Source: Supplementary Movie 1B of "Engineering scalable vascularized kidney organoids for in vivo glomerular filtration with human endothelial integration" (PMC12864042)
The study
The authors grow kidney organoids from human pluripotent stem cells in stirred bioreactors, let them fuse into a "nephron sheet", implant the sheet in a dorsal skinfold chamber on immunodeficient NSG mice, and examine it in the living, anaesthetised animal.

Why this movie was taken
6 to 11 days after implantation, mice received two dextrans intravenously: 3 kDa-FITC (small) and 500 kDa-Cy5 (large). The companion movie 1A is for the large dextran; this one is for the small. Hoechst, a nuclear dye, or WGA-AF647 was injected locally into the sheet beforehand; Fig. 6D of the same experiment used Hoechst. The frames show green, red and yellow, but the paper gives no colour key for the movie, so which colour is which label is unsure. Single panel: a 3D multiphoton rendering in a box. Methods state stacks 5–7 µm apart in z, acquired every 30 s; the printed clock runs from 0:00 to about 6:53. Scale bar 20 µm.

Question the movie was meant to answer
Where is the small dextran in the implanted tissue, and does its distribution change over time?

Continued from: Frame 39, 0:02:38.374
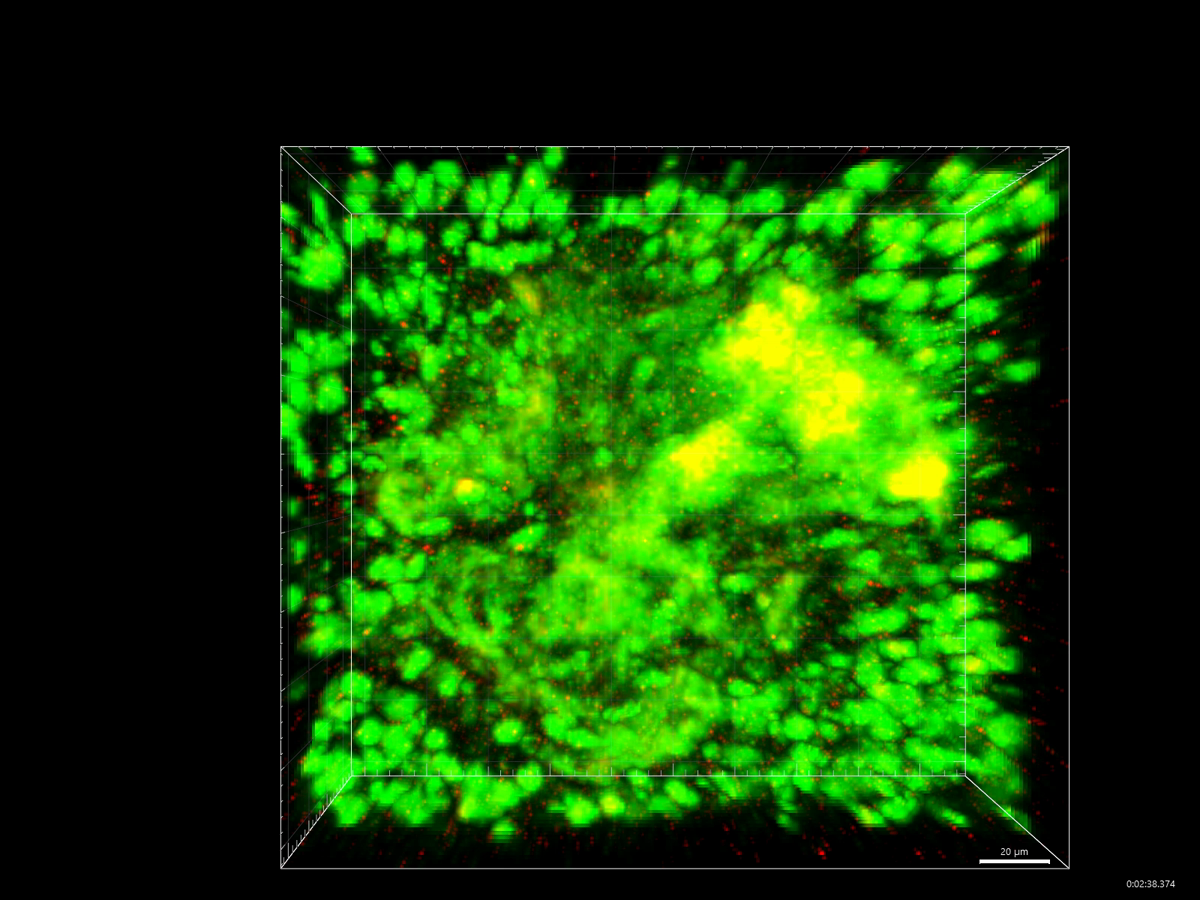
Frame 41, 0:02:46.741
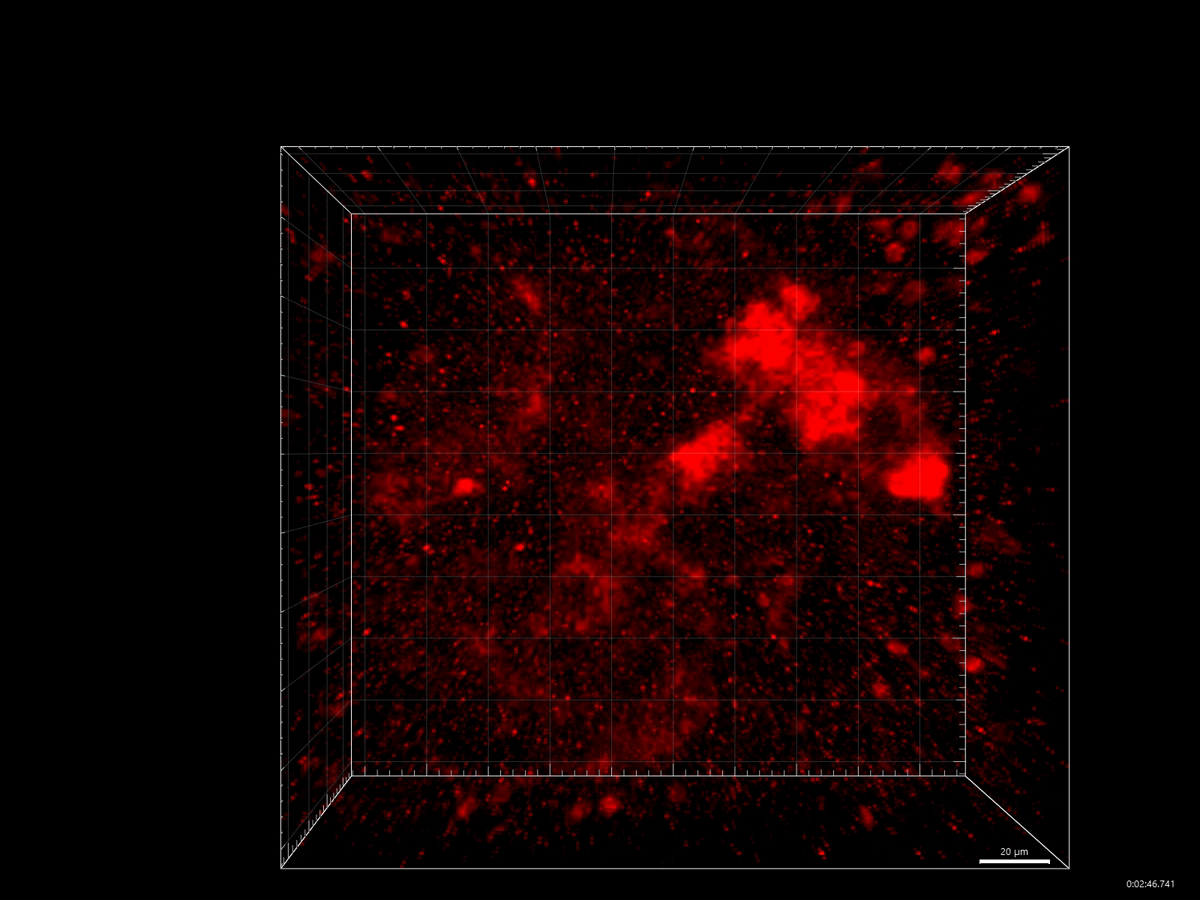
The graft itself has probably not changed. The FITC-channel signal disappears in one step, as it did before, while the patches and many individual spots beyond the cells match the volume just shown, so this is most likely the same volume with that channel hidden, leaving what is probably the large dextran.

Seen alone, the Cy5 signal still joins the large patch's two lobes through a bright bridge, so the pool has not split into two compartments. The trail and the compact remote spot also remain, fitting retained material.

Compared with the earlier view of this channel alone, several small peripheral bodies stand out more strongly, while most nuclei still leave little trace. This selectivity could mean dying cells taking up material, altered Hoechst in certain nuclei, or autofluorescence that grows with damage. The faint haze also follows the diffuse FITC-channel signal, so the large tracer or a shared fluorescence is present there at low level. No tracer entry into a lumen, clearance or filtration is shown.

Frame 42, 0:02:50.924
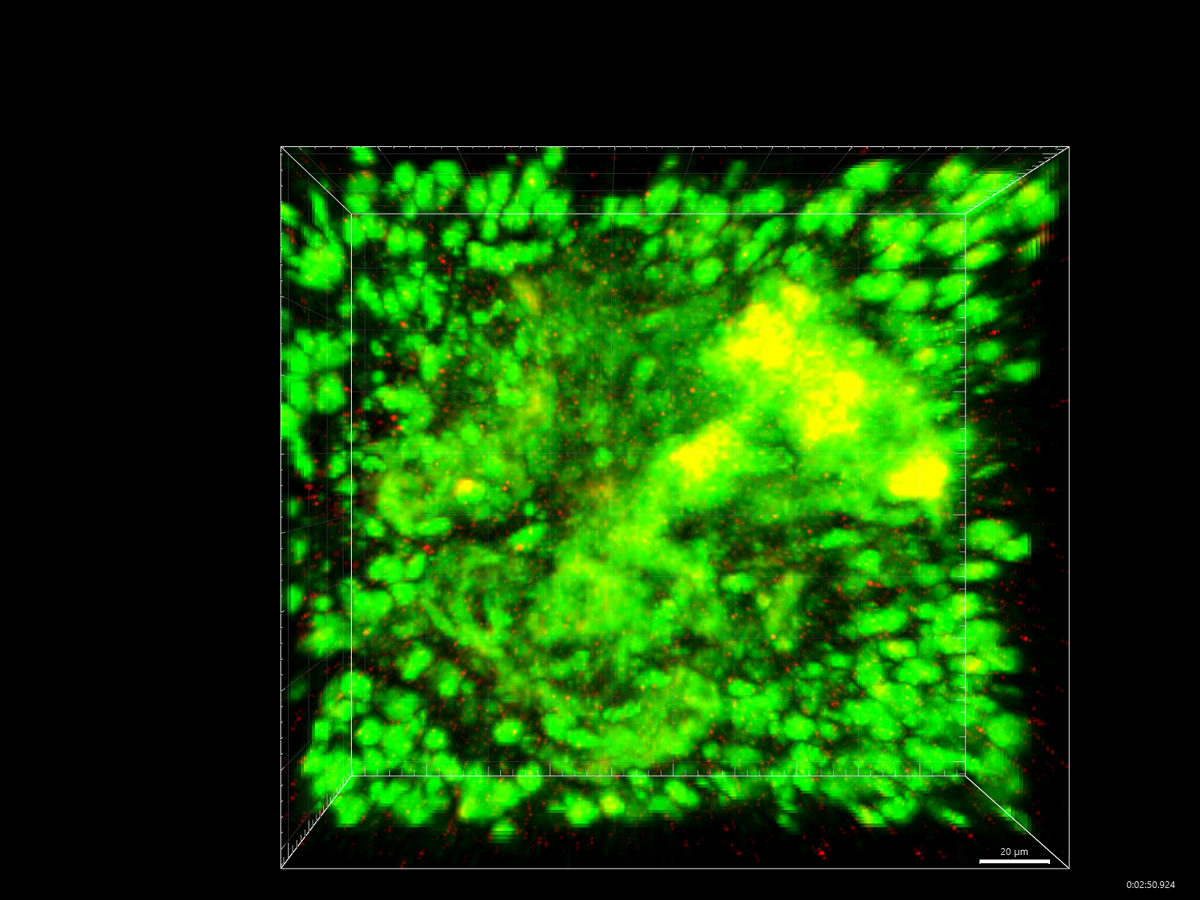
The graft shows no change over these 4 s. The FITC-channel signal returns while the patches and many individual spots beyond the cells match one for one, so this is most likely the same volume with that channel switched back on, unlike the earlier return, which came with new puncta.

The overlay does help place the faint peripheral Cy5 bodies: below the edge patch, they fall on individual nuclei rather than in the gaps between cells. Neighbouring nuclei that look just as bright carry little of this signal, which argues against uniform bleed-through, though saturation could hide the brightest nuclei. Endocytosed dextran should sit in vesicles beside the nucleus, and nuclear pores exclude even 70 kDa dextran from an intact nucleus (PMC11020410), so a 500 kDa tracer would need a badly damaged cell; altered Hoechst or autofluorescence are at least as likely. Overlap in depth could also mimic this. The edge patch, about 17 µm across, could be one large cell, a small cluster or a pool. No entry, clearance or filtration is shown.

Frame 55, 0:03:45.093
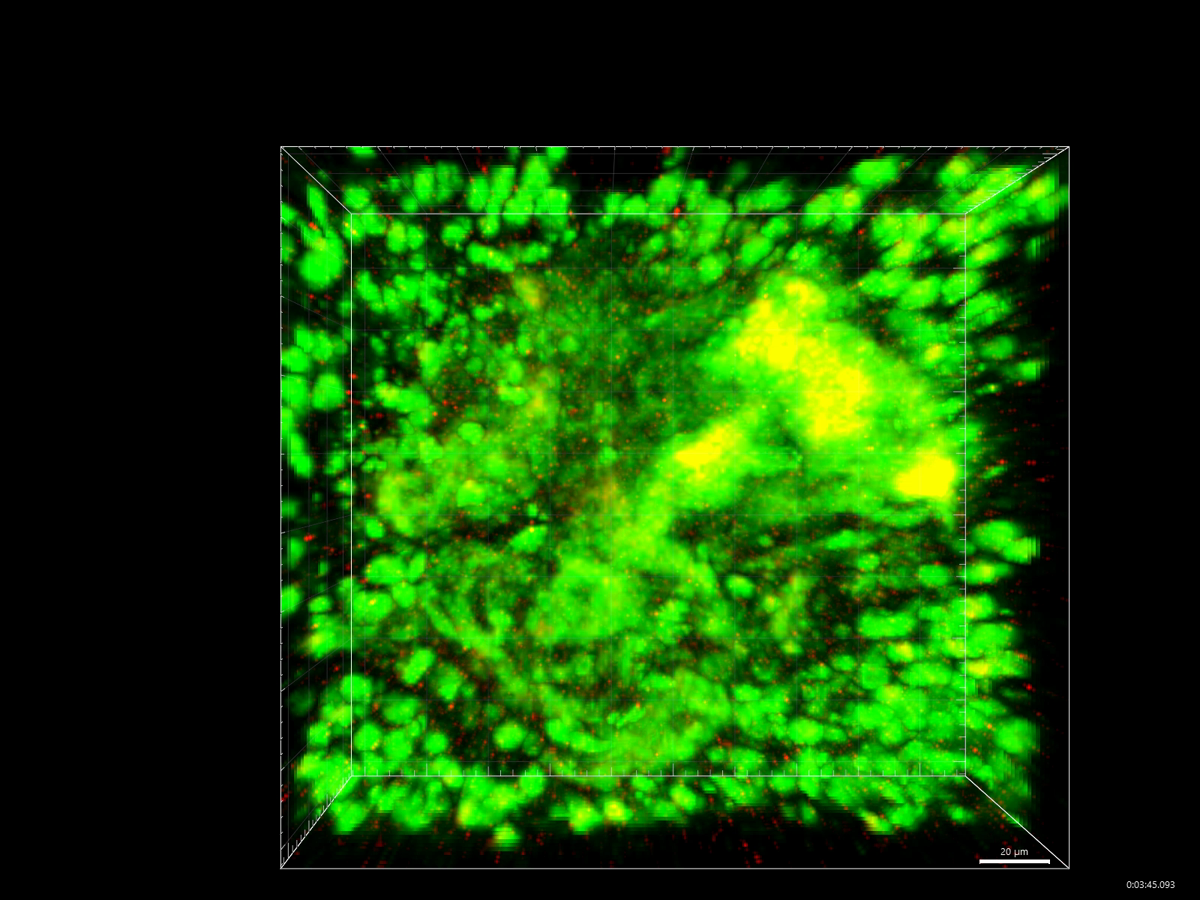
The graft keeps its bright pools while the tissue spreads slowly outward, with neighbours staying together. Over two new volumes the edge patch moves about 2.5 µm, nuclei near the lower and upper margins move away from each other, and those on the far side stay put, which amounts to a uniform enlargement of a little over 1%. Tissue rising toward the viewer with some sideways drift fits best; true swelling is possible.

The large patch behaves as two parts. Its core brightens at the first new volume and returns at the second, whereas the outer lobe continues to dim in the Cy5 channel. Whole-patch washout or bleaching would not separate them so well; local loss or a change in sampled depth could.

The compact remote spot weakens across both volumes but is still faintly present, while the cell beside it keeps its FITC-channel signal, so the material is dispersing, being processed or leaving the sampled depth.

Below the edge patch, the same individual nuclei gain Cy5-channel signal while their neighbours do not, as progressive cell damage or dye conversion would produce. No lumen fills and no tracer front advances.

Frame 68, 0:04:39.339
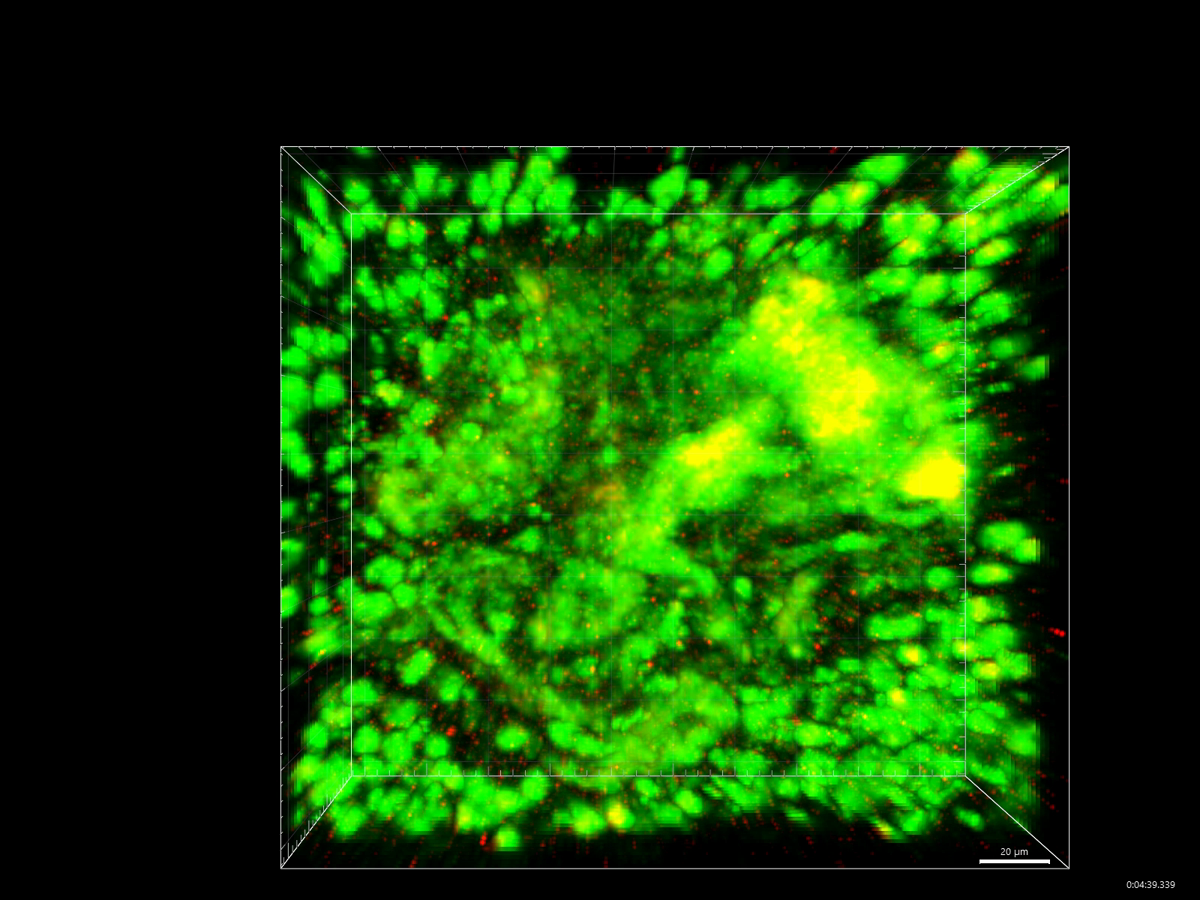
The graft keeps its Cy5-channel signal in the same central structure while the tissue continues to be gently displaced. Across two new volumes, the edge patch moves another 2 µm or so and the whole field enlarges by about another 1%, neighbours staying together. In the last volume, some nuclear borders below the edge patch look sheared, as breathing during a stack would produce, so cell retraction need not be invoked.

The large patch's outer lobe loses about a quarter of its Cy5 signal and its bridge thins, while the core and edge patch stay nearly constant. The FITC channel in the same lobe also begins to fall. Loss of both together fits that part of the structure leaving the sampled depth; draining of a shared space is not excluded.

The mixed-signal nuclei below the edge patch remain recognisable and continue to brighten in the Cy5 channel, so particular cells are accumulating this signal, or their dye is changing. An elongated body about 17 µm long nearby persists; it could be a stromal cell or capillary segment, but no flow shows. No lumen fills.

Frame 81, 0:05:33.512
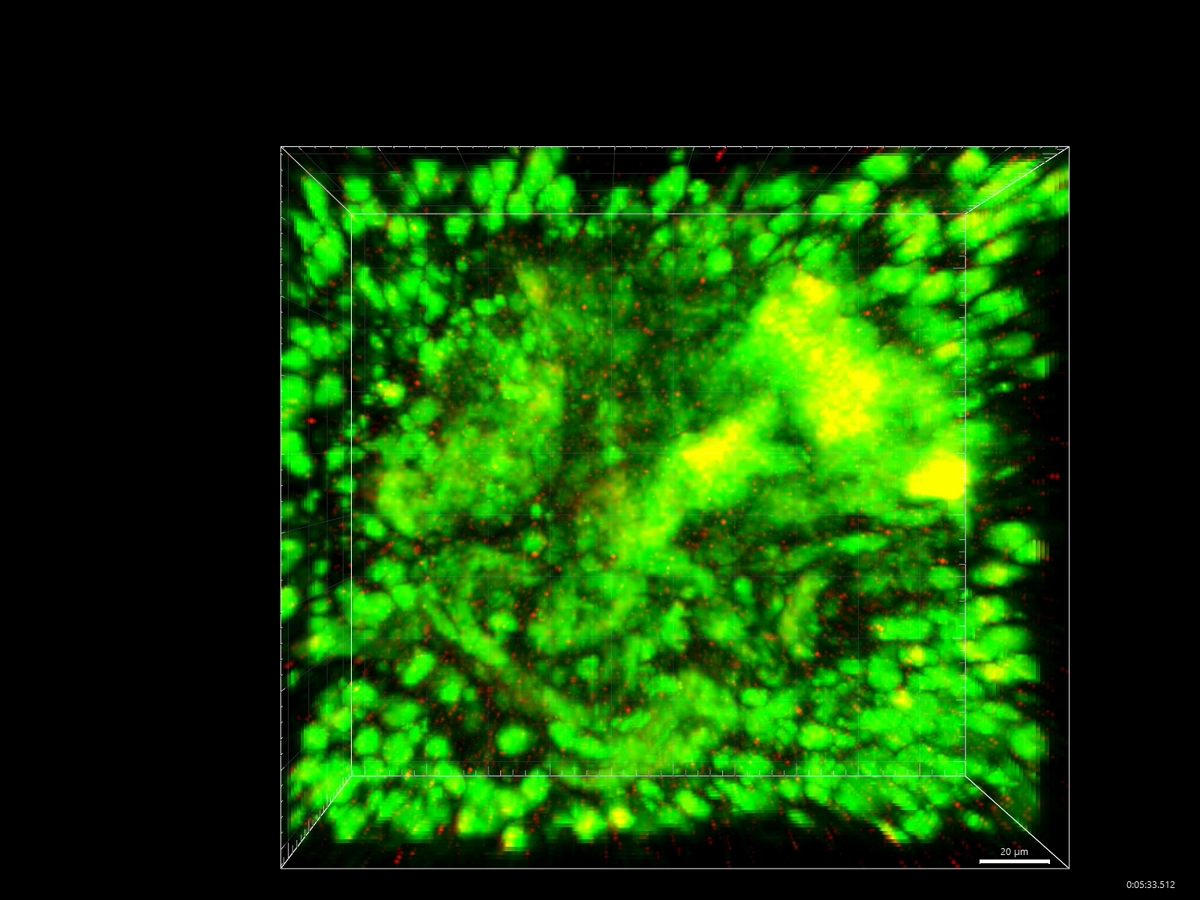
The graft keeps its Cy5-channel signal in the same central pools while the tissue spreads a little further at a single new volume. The edge patch moves about another 1 µm, lower and upper margins separate slightly, far-side nuclei barely move and neighbours stay together. Because the enlargement is similar in every direction, tissue rising toward the viewer or swelling explains it better than a one-sided stretch or migrating cells.

The large patch's outer lobe continues to dim, by nearly a fifth, and separates from the core, which is almost unchanged; the smaller patch regains slightly. Both channels weaken in the outer lobe and in the rounded mass below the trail, where curved streaks now show more clearly. That fits overlying tissue leaving the sampled depth and uncovering what lies behind it, although loss of tracer from these places could add to it.

The elongated body looks longer and more curved, but shows no flow. The same mixed-signal nuclei persist below the edge patch and are slightly brighter in the Cy5 channel, with no tracer front or newly filled lumen.

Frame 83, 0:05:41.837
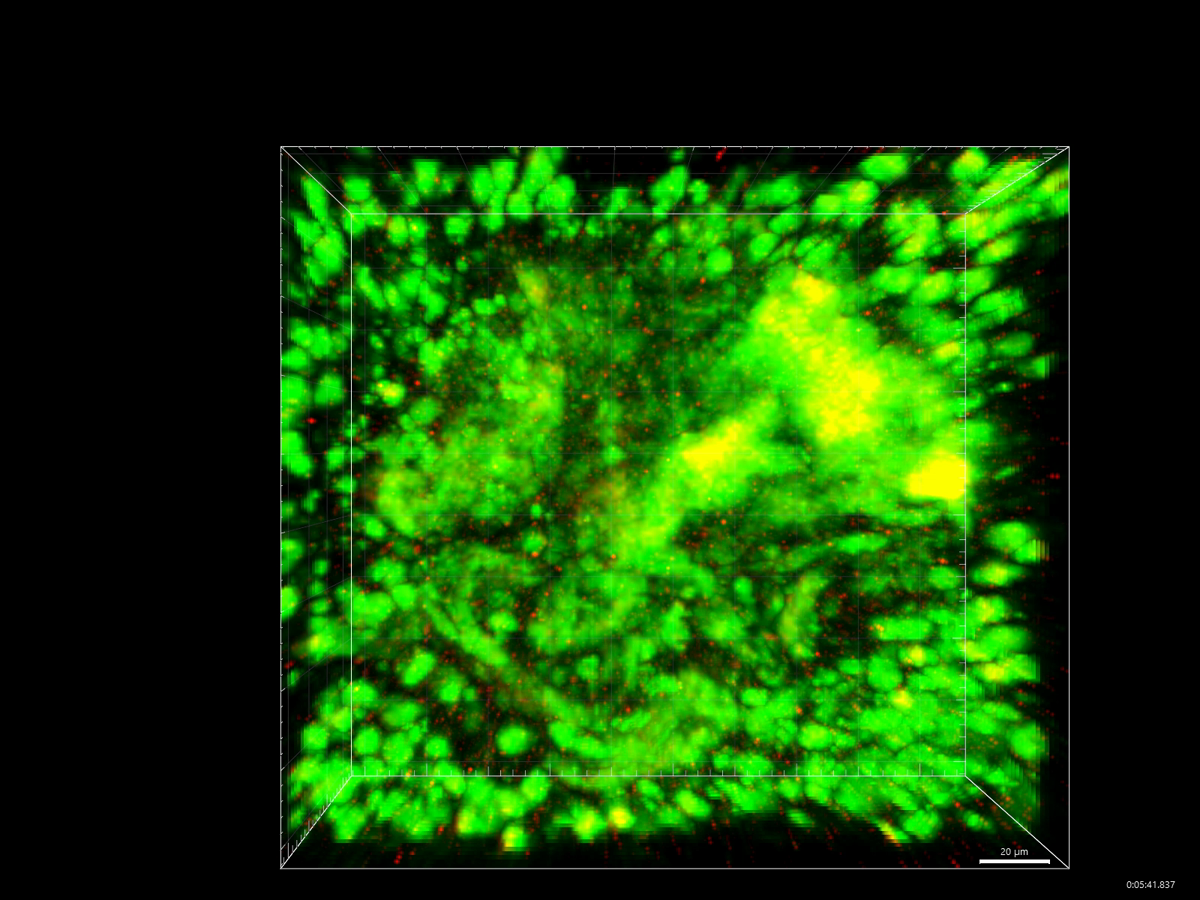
The graft shows no change over these 8 s: the nuclei, the saturated central patches and single puncta, including those in the dark space beyond the cells, match one for one. Since puncta are almost wholly replaced at each new volume, this is probably the same volume shown again. The stillness therefore says nothing about whether either dextran is held, exchanged or cleared.

Even the sheared borders of nuclei near the lower edge of the mass recur exactly. They are probably breathing or drift recorded while that one stack was scanned, not cells changing shape now.

The long curved bands in the tissue below the trail carry mostly the FITC-channel signal, with only a weak Cy5 contribution. Small dextran without the large one would look like this in a tubule or its wall, but Hoechst in flattened or overlapping nuclei would too. No hollow lumen is resolved within the bands, so they are a possible site of size-selective passage and not evidence for it.

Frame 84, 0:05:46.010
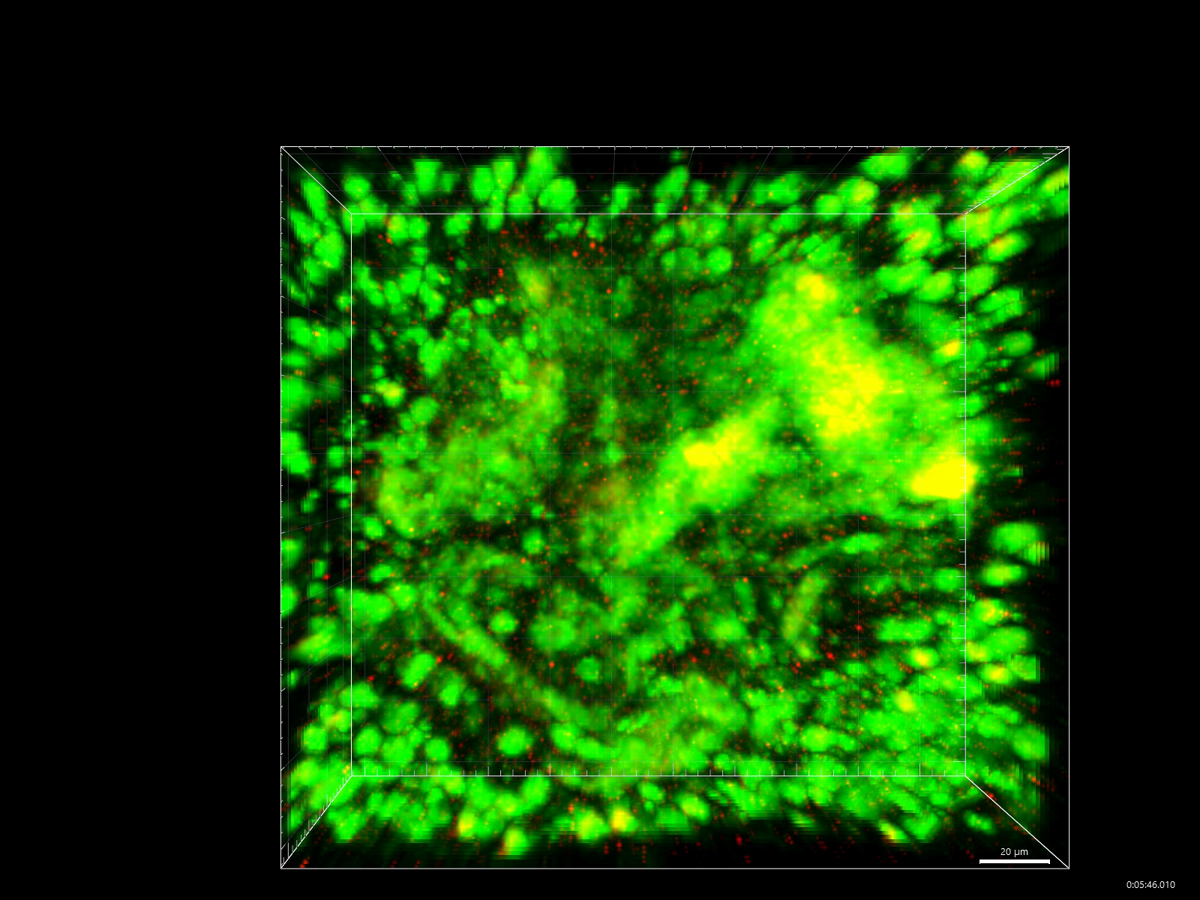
The graft keeps its Cy5-channel signal in the same central pools while its depth or position shifts again. Nearly all puncta are replaced, so this is a new volume, about 33 s after the last. The edge patch moves a further 1 to 1.5 µm, other margins also edge outward and far-side nuclei stay put, continuing the slow even enlargement.

Below the trail, the diffuse rounded mass gives way in both channels to separate nucleus-sized bodies, although the long diagonal band persists. A depth change that removes overlying haze would explain this, and it makes overlapping nuclei a likely contributor to the curved bands there.

The large patch's outer lobe loses most of its remaining saturated area, whereas the core, smaller patch and edge patch keep nearly the same mean signal. The fading is therefore local and has continued in one direction, and it now shows clearly in the FITC channel too; depth change and loss of both tracers from that lobe remain open. The same mixed-signal nuclei persist. No lumen fills and no tracer front appears.

